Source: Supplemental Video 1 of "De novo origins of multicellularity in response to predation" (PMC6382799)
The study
The authors kept outcrossed populations of the green alga Chlamydomonas reinhardtii for 50 weekly transfers, with the filter-feeding predator Paramecium tetraurelia (populations B) or without it (control populations K). They then isolated single strains and compared their life cycles.

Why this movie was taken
It shows a strain from control population K1, kept without predators, as a comparison for the predator-exposed strains. The text cites Videos 1 and 2 together for K1; this is probably strain K1-01, but it could be K1-06. No predators are described in these growth wells. Cells grow in liquid TAP medium in a 96-well plate, imaged at 200x near the centre and bottom of the well. Single panel, colour transmitted light, no fluorescent marker; the algae appear green. The method states one image every 30 min for 72 h, but the file has 91 frames (about 76 distinct), so its exact time span is unsure. No clock or scale bar is visible; C. reinhardtii cells are about 10 µm across.

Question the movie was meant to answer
How do cells of this strain grow and reproduce over time, and in what form do offspring leave their parent?

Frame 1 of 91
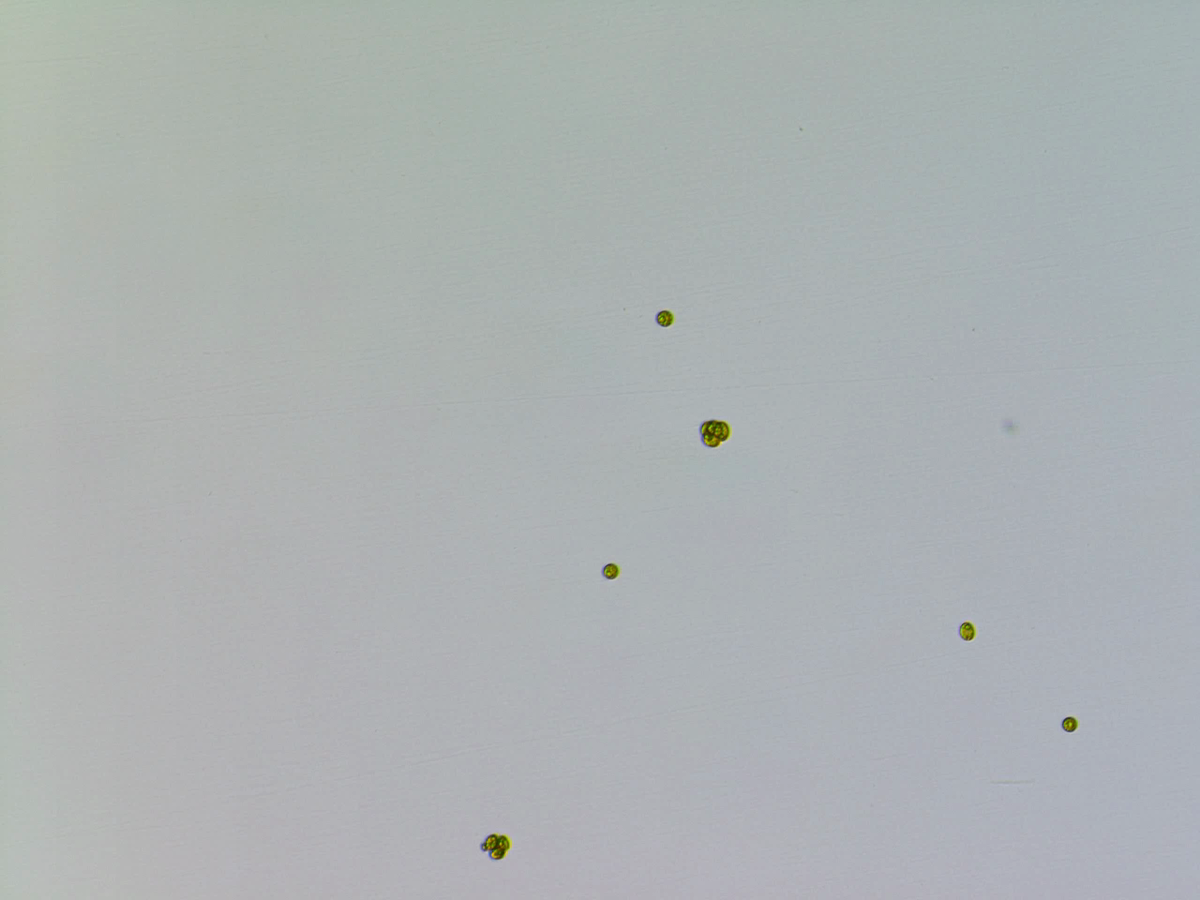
Chlamydomonas reinhardtii is a single-celled alga in which one cup-shaped chloroplast fills most of the cell, so chlorophyll absorption gives the contrast here. Normally a cell carries two flagella and a glycoprotein wall. It grows through a long G1, in TAP using both light and acetate, and can enlarge many-fold. It then divides by multiple fission: n rapid rounds of DNA replication and cleavage inside the mother wall yield 2^n daughters. The daughters rebuild flagella and secrete a hatching protease (sporangin) that digests the mother wall, so they usually swim off singly. If hatching fails or daughters adhere, they stay together as a palmelloid-like group. The movie asks which route this strain takes after 50 transfers without a predator.

At the start the well floor is sparsely settled. Four solitary cells, round to slightly oval, appear undivided, and the pale spot inside some is probably the pyrenoid, where CO2 is fixed. Two compact groups show about three or four lobes each, so grouped cells exist here even without Paramecium. These could be recently divided daughters awaiting release or siblings that have stayed attached; one frame cannot tell. Flagella are not resolved, so whether the resting cells can swim is also open.

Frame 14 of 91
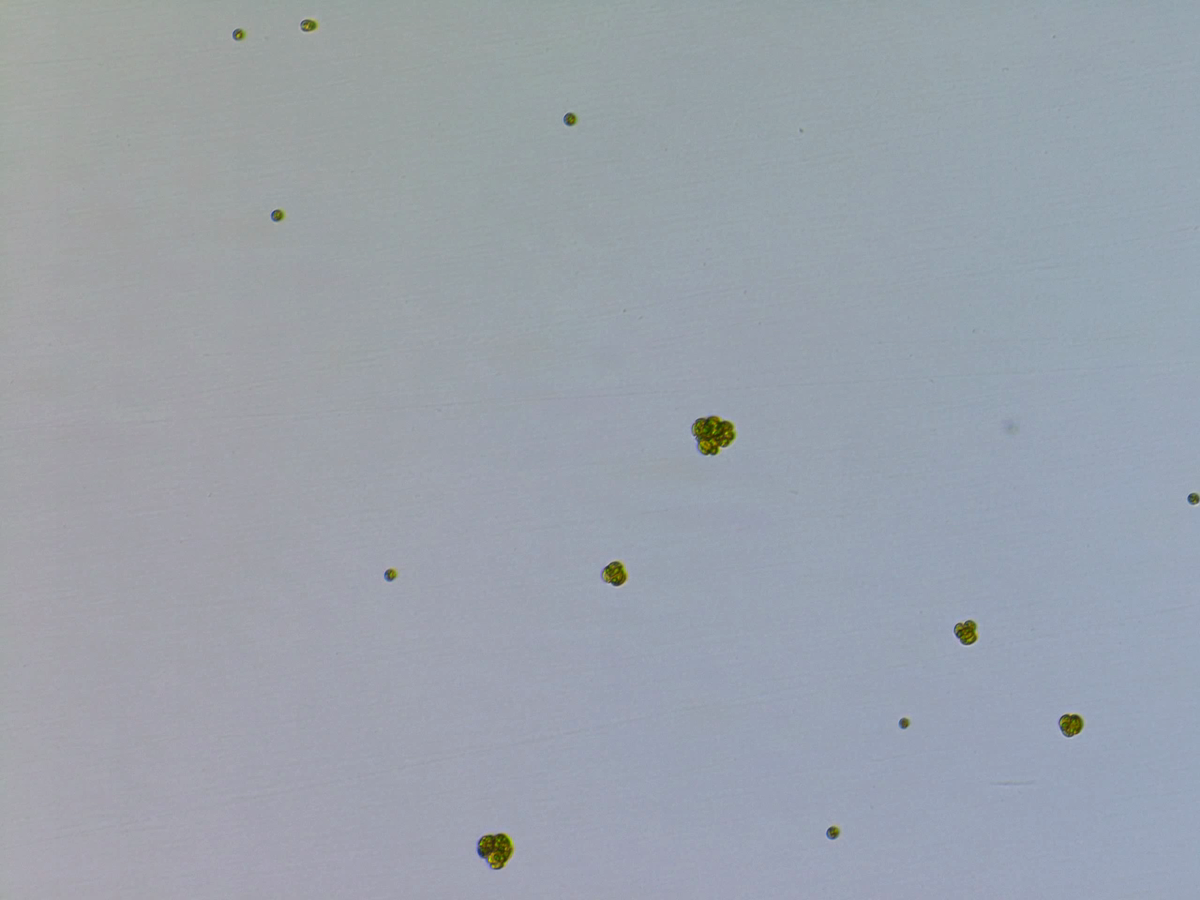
The population has passed from growth into division, and two routes for offspring now coexist. The four solitary cells enlarged in place and were first cleft at about frames 6-10, when only 10-20% wider than at the start. They were probably well grown already, because the small singles seen at frame 14 are only about two-thirds as wide as the founders were at frame 1; multiple fission of such a mother into about four daughters fits that size. Three are now compact groups of roughly four, still where they settled and still enlarging, so the daughters grow inside the group. The fourth, the uppermost, is present at frame 12 and gone at frame 13. One small single is in view then, and eight, widely scattered, at frame 14. Its daughters probably hatched and swam off, but it showed only three or four lobes, so several of the eight must have come from outside the field. Swimming was not captured.

The two original groups did not disperse. Their members grew, and the central group now shows about eight or more lobes, so its members have probably divided while attached. This favours sibling groups that outlast a cell cycle over daughters merely awaiting release, but whether a retained mother wall or sticky matrix holds them is unresolved.

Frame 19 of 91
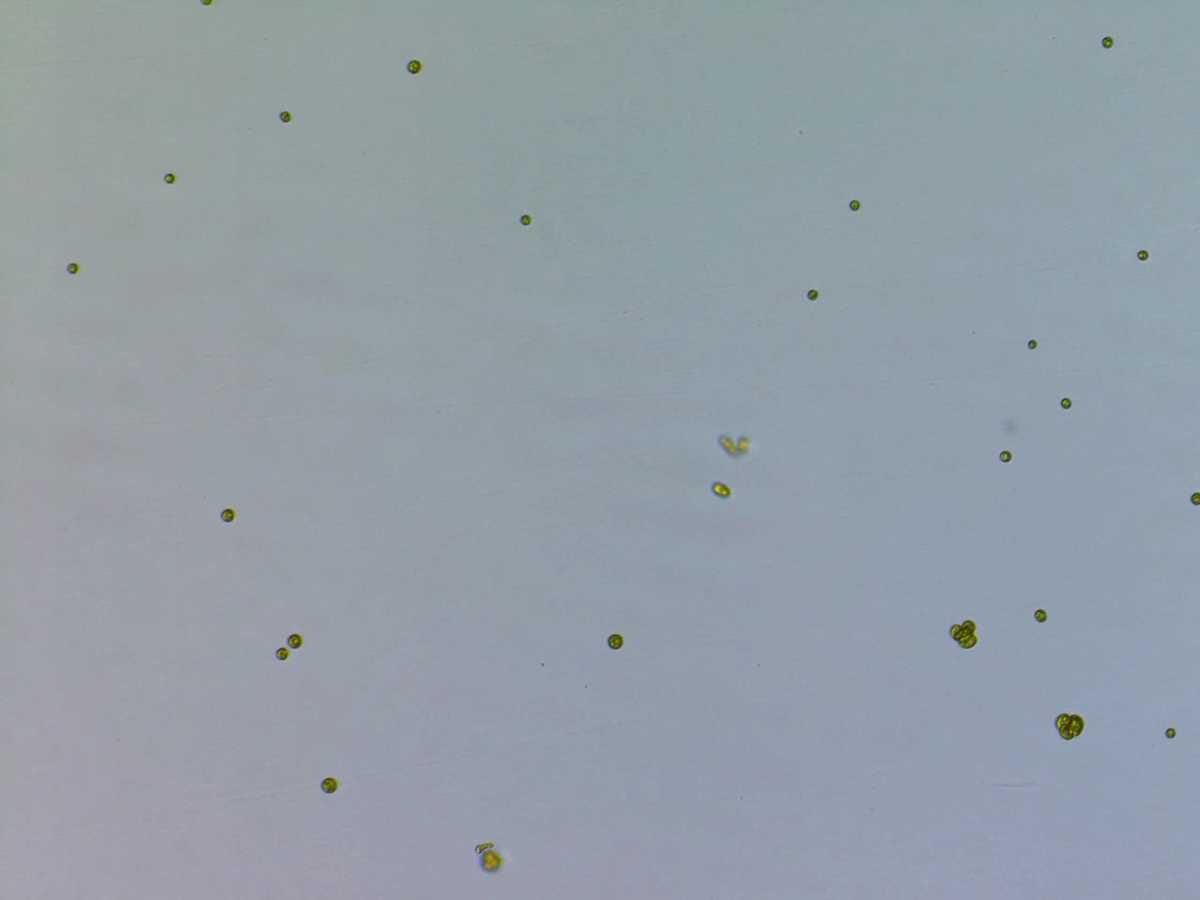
The attached groups are now releasing their members, mostly as single cells, so sibling attachment in this strain looks like a delay more than a permanent form. The bottom group stays compact until frame 17, then opens at frame 18 into eight or more oval cells beside one member that stays compact and lobed. By frame 19 the loose cells are gone, leaving a compact cluster lifted off the focal plane and a small curved sliver. The members of this group therefore behave as separate mothers, and one brood has not hatched. The central group follows between frames 18 and 19, leaving a few lifted cells; the small group below it also vanishes. My earlier reading of persistent groups therefore needs softening.

Such a long hold and sudden break suits enzymatic loss of a wall or matrix, probably by sporangin. The sliver keeps its pigment, so it is more likely a left-behind or damaged cell than an empty wall. Medium flow is unlikely to have broken the groups, since the two right-hand groups stay put, their cells enlarging slightly.

Singles rise from about 8 to 21. Some of this rise came while all the groups were still intact, so cells also swim in from outside. Many relocate between early frames, while several then hold position and grow, as if settled. Flagella remain unresolved.

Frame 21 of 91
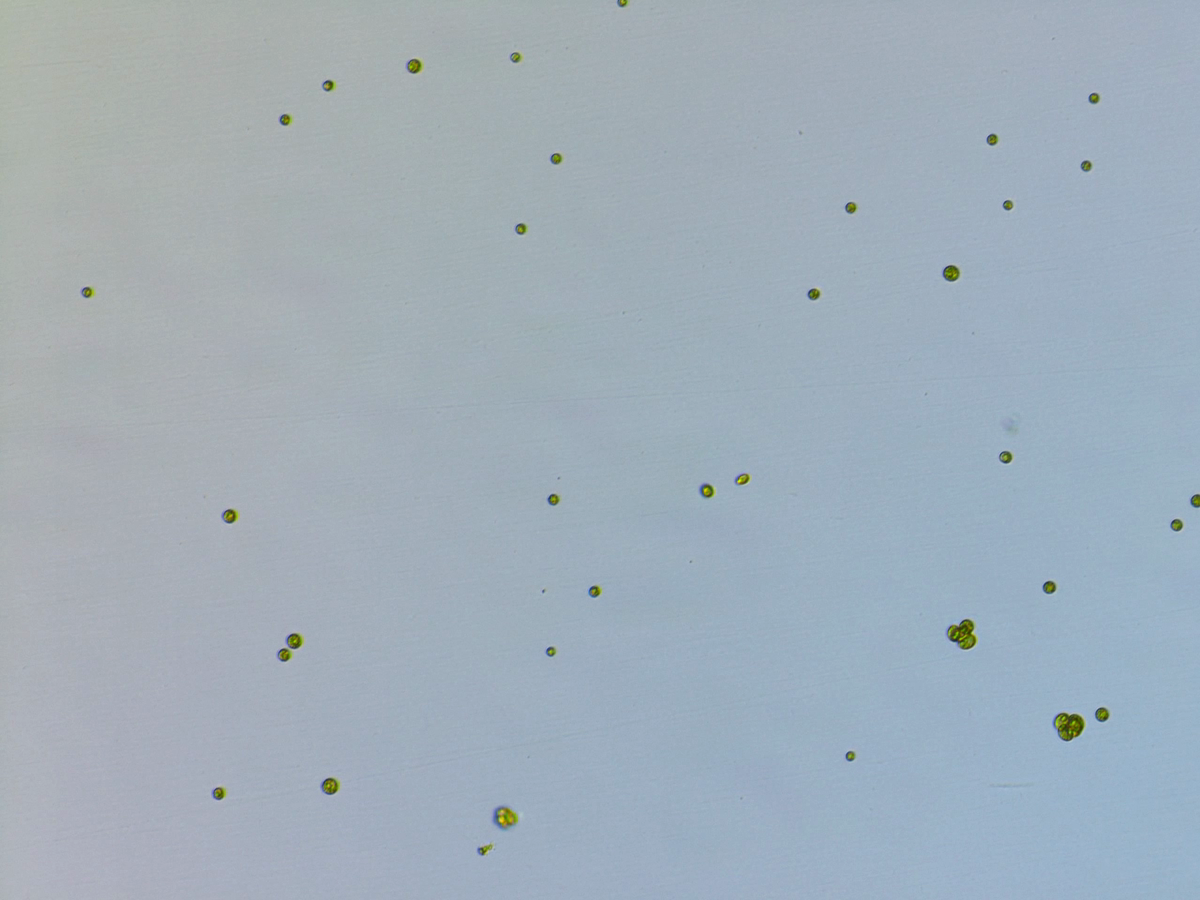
The population is still moving from attached siblings to free single cells, and dispersal of the central group is finishing. Its last few lifted cells thin to two by frame 20 and lie apart by frame 21, while free cells rise from about 21 to roughly 30. Some of these may have swum in from outside the field.

Release is not purely cell by cell. The compact, slightly defocused cluster of about four cells left by the bottom group is still whole, though it has shifted a little, so one brood stays attached after its neighbours have gone. The pigmented sliver beside it now appears as a small round body with a thin tail, so it may be a damaged or poorly separated cell.

About ten singles hold position while others relocate between frames, fitting settled and swimming cells side by side. The single beside the lower-right group was elsewhere in frame 20, so it arrived from another place and was not released there; one frame cannot show whether it has settled. Both right-hand groups keep their lobes, so hatching is asynchronous and these siblings have not yet separated.

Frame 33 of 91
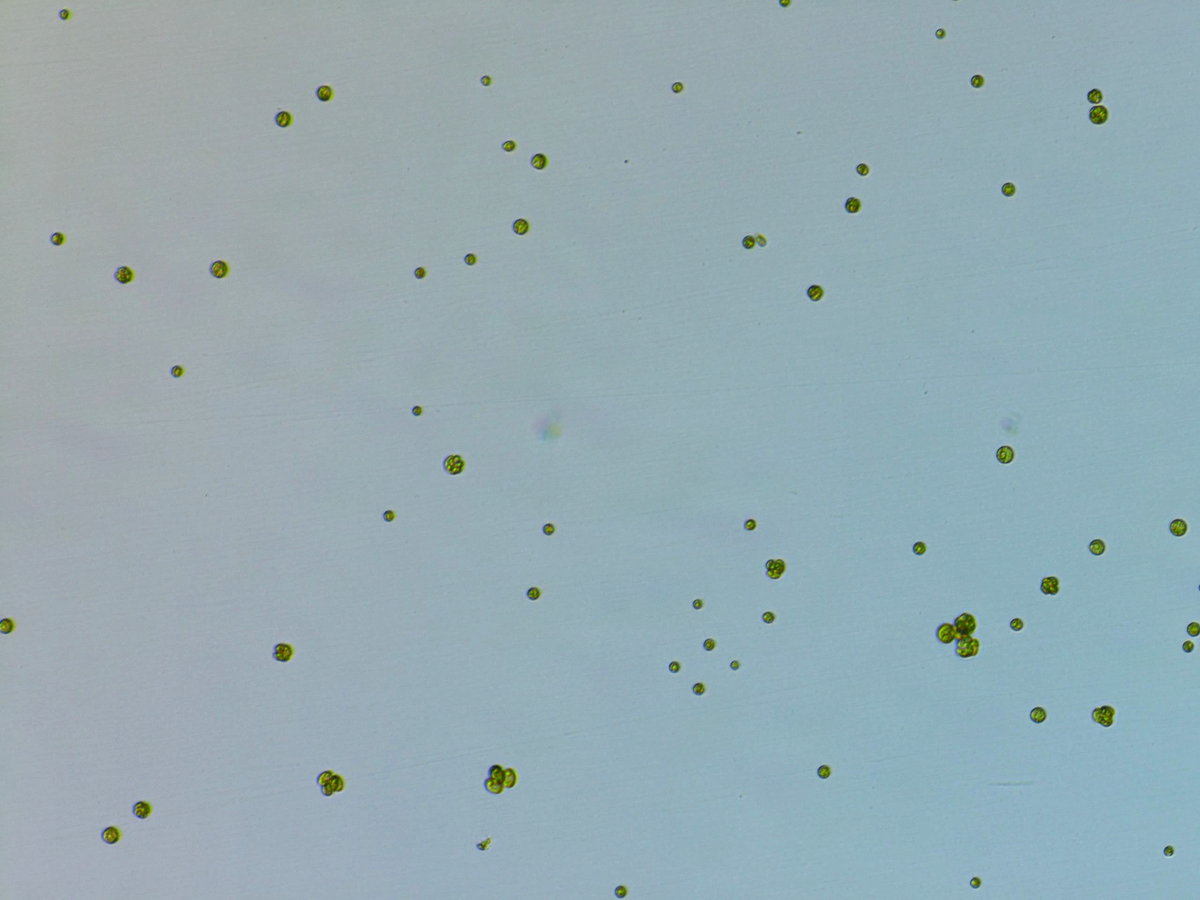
A second generation of mothers is now growing and dividing, often where released cells had settled. The single by the lower-right group stayed there, and it and the one above it enlarge in place and become lobed by frame 33, as do several others. The upper one widens nearly one and a half times from frame 21, roughly a threefold gain in volume, which fits growth through G1 followed by multiple fission inside the mother wall.

Sibling groups take the same course. The lower-right group gains lobes from about frame 25, loosens by frame 29 and is gone at frame 30, with a few small singles nearby soon after, so its hatching was only delayed. The other right-hand group behaves as four separate mothers: one shifts outward at frame 26, turns lobed and leaves by frame 32, while the other three grow and at least two become lobed while still attached. Attachment therefore does not block growth or division. The bottom fragment's cells also enlarge together.

Singles rise to about 50, many of them small, as expected from hatching, though immigration probably contributes. Release remains asynchronous, and mostly as single cells.

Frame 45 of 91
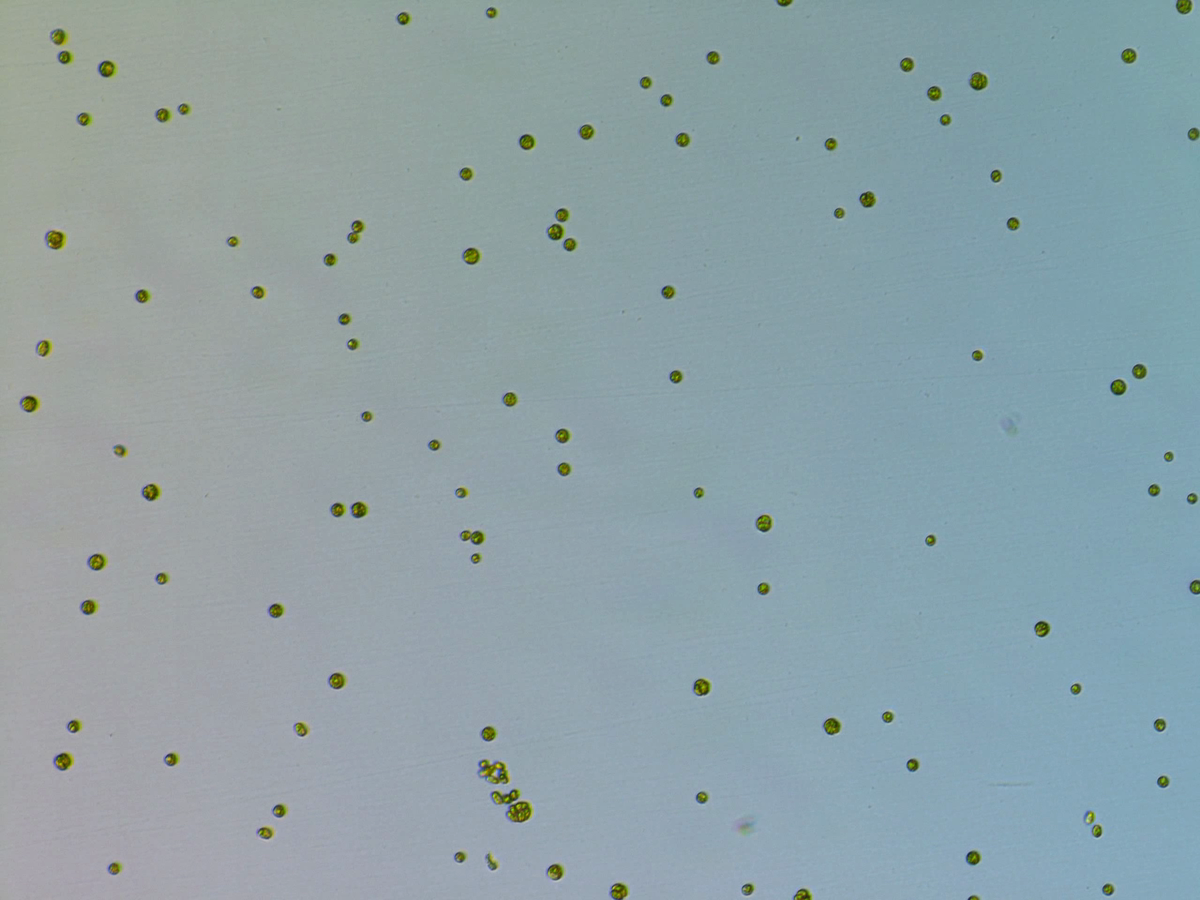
A wave of hatching empties most second-generation mothers by frame 39, and many of their offspring then settle and begin a third round of growth. The right-hand trio shows how: each attached mother cleaves internally, and by frame 37 loose oval cells surround one still-round mother and a loosening rosette. By frame 39 all are gone. Daughters therefore leave mother by mother and finally disperse as single cells, even when mothers hatch side by side. Mother-wall digestion by sporangin would explain this, but no wall remnant is clear.

Release is less staggered than I implied. The bottom fragment still lags: its members divide while attached, and only at frame 45 do small cells spill out beside one compact, lobed mother.

Free cells roughly double, to almost 100, probably with some immigrants. From frame 39 many hold position and enlarge, consistent with G1 growth. Some lobed groups appear and vanish near the right edge, so intact groups probably drift or swim too.

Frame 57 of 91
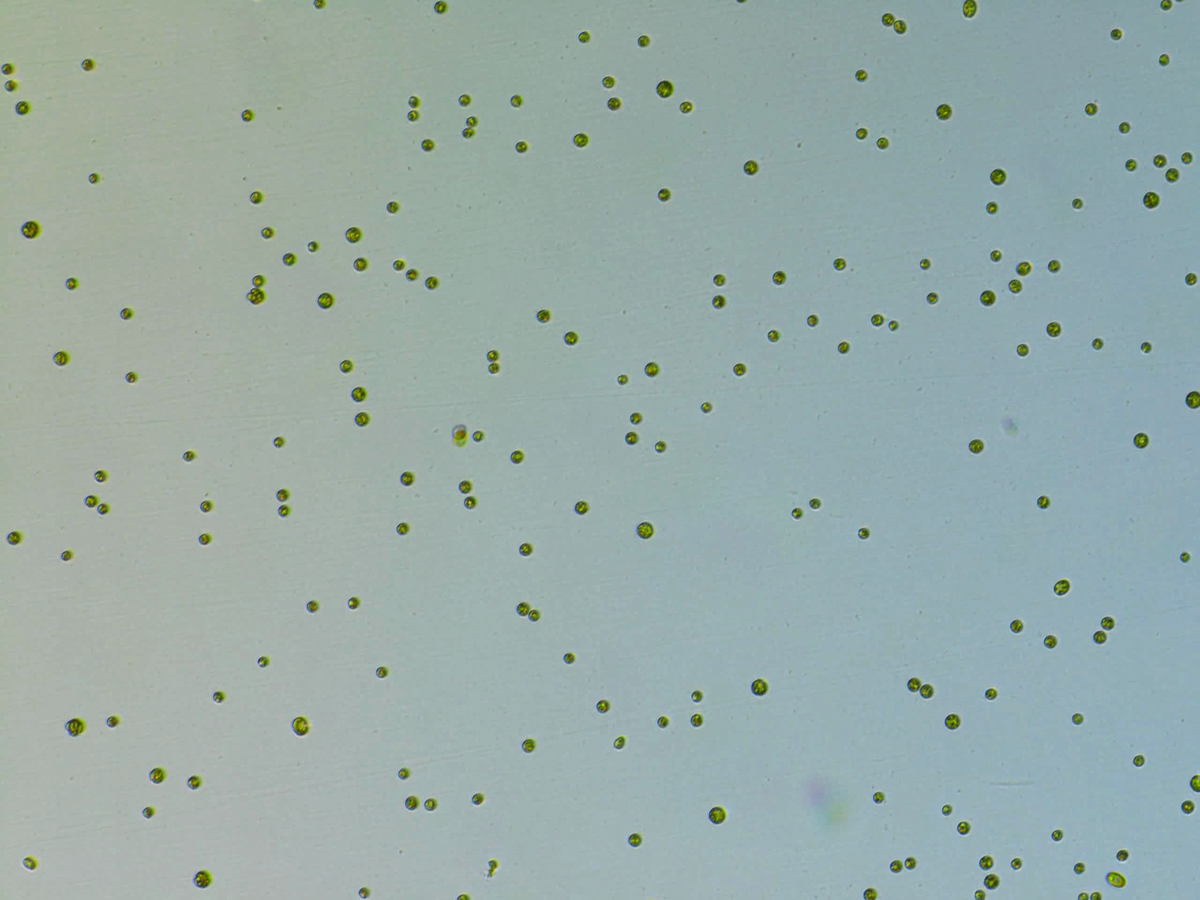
The third generation is now hatching, and single cells remain the main product. Settled cells enlarge, become lobed and then disappear from their sites, one at a time from frame 49 to 55. Of two neighbouring left-side mothers, one is lobed at frame 52 and gone at 53, and the other is lobed at 53 and gone at 54. Daughters therefore leave soon after the outline becomes lobed, sooner than the first sibling groups did, probably because the mother wall is digested promptly. Their release was not caught, and some mothers could have left intact.

The lagging bottom group shows release more directly. Its last lobed mother opens at frame 46 into a rosette of about eight small cells, a loose set of about five elongated cells lies nearby at frame 47, and that set is gone at frame 48. No group from the start now persists. I called hatching wave-like, but here it is staggered.

Free cells rise from about 100 to nearly 190, mostly small and scattered, with immigration possible. Some hold position from frame 53 while others relocate, so settled and probably swimming cells still coexist. The bottom sliver neither grows nor divides, favouring debris or a damaged cell.

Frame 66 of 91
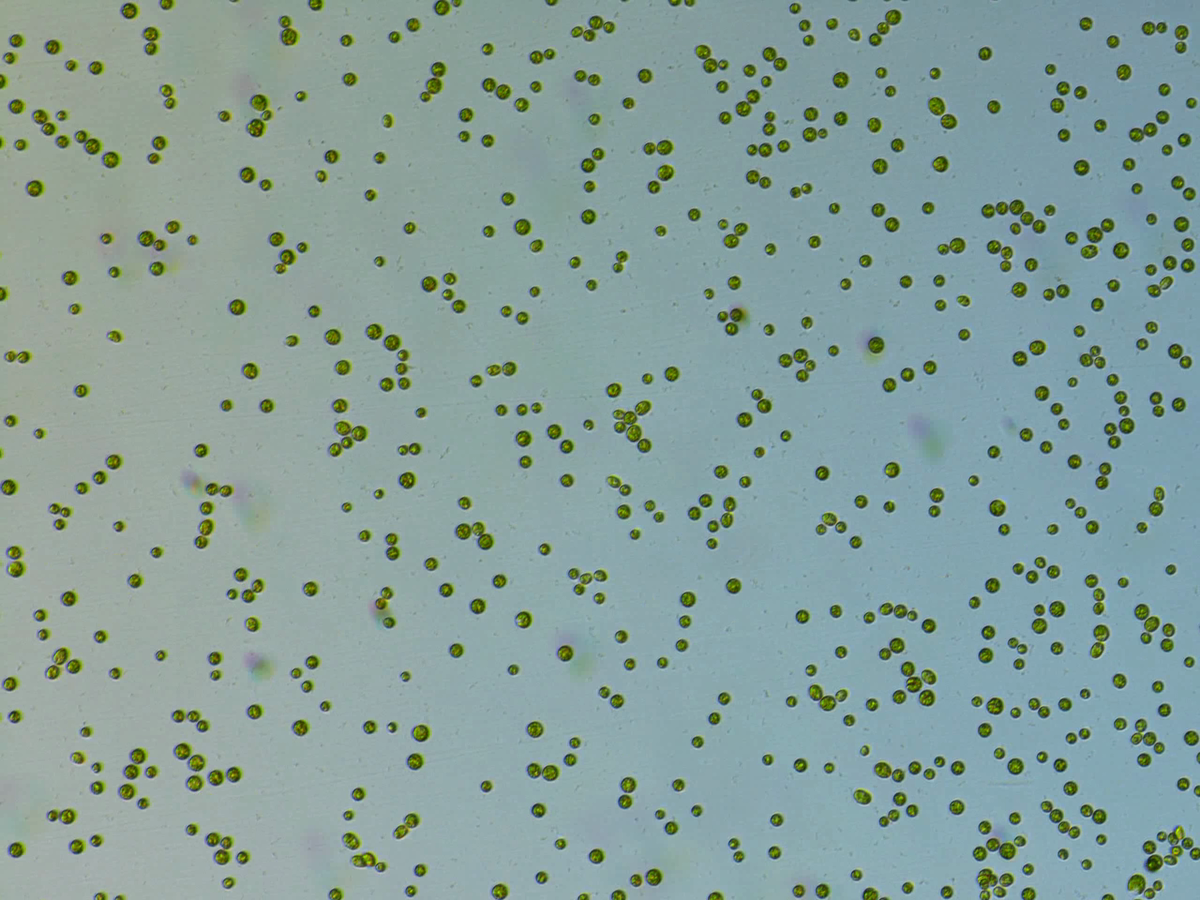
Free cells are now accumulating on the well floor faster than division there can explain, so settling from the medium above probably dominates. Cells in view dip from nearly 190 to about 160 at frame 60, then climb to about 255 at frame 63 and about 650 at frame 66. Several large cells arrive already grown alongside small ones, and blurred cells hang above the floor, so the suspension looks well stocked. Why they settle now is open: reduced swimming, flagellar loss or a response to light are all possible. The earlier dip shows cells also leave, so counts should not be read as reproduction alone.

Reproduction and growth continue underneath. A neighbouring pair on the right side holds position from frame 57, enlarges by 63 and shows internal clefts by 65-66, as in growth followed by the first cleavages of multiple fission. Another cell, in the upper right, has stayed in one place since about frame 61 and is slowly enlarging, so some cells do settle lastingly among the moving ones. Some small cells lie in loose clusters, perhaps fresh siblings or chance neighbours, but single cells still predominate and no large attached colony forms.

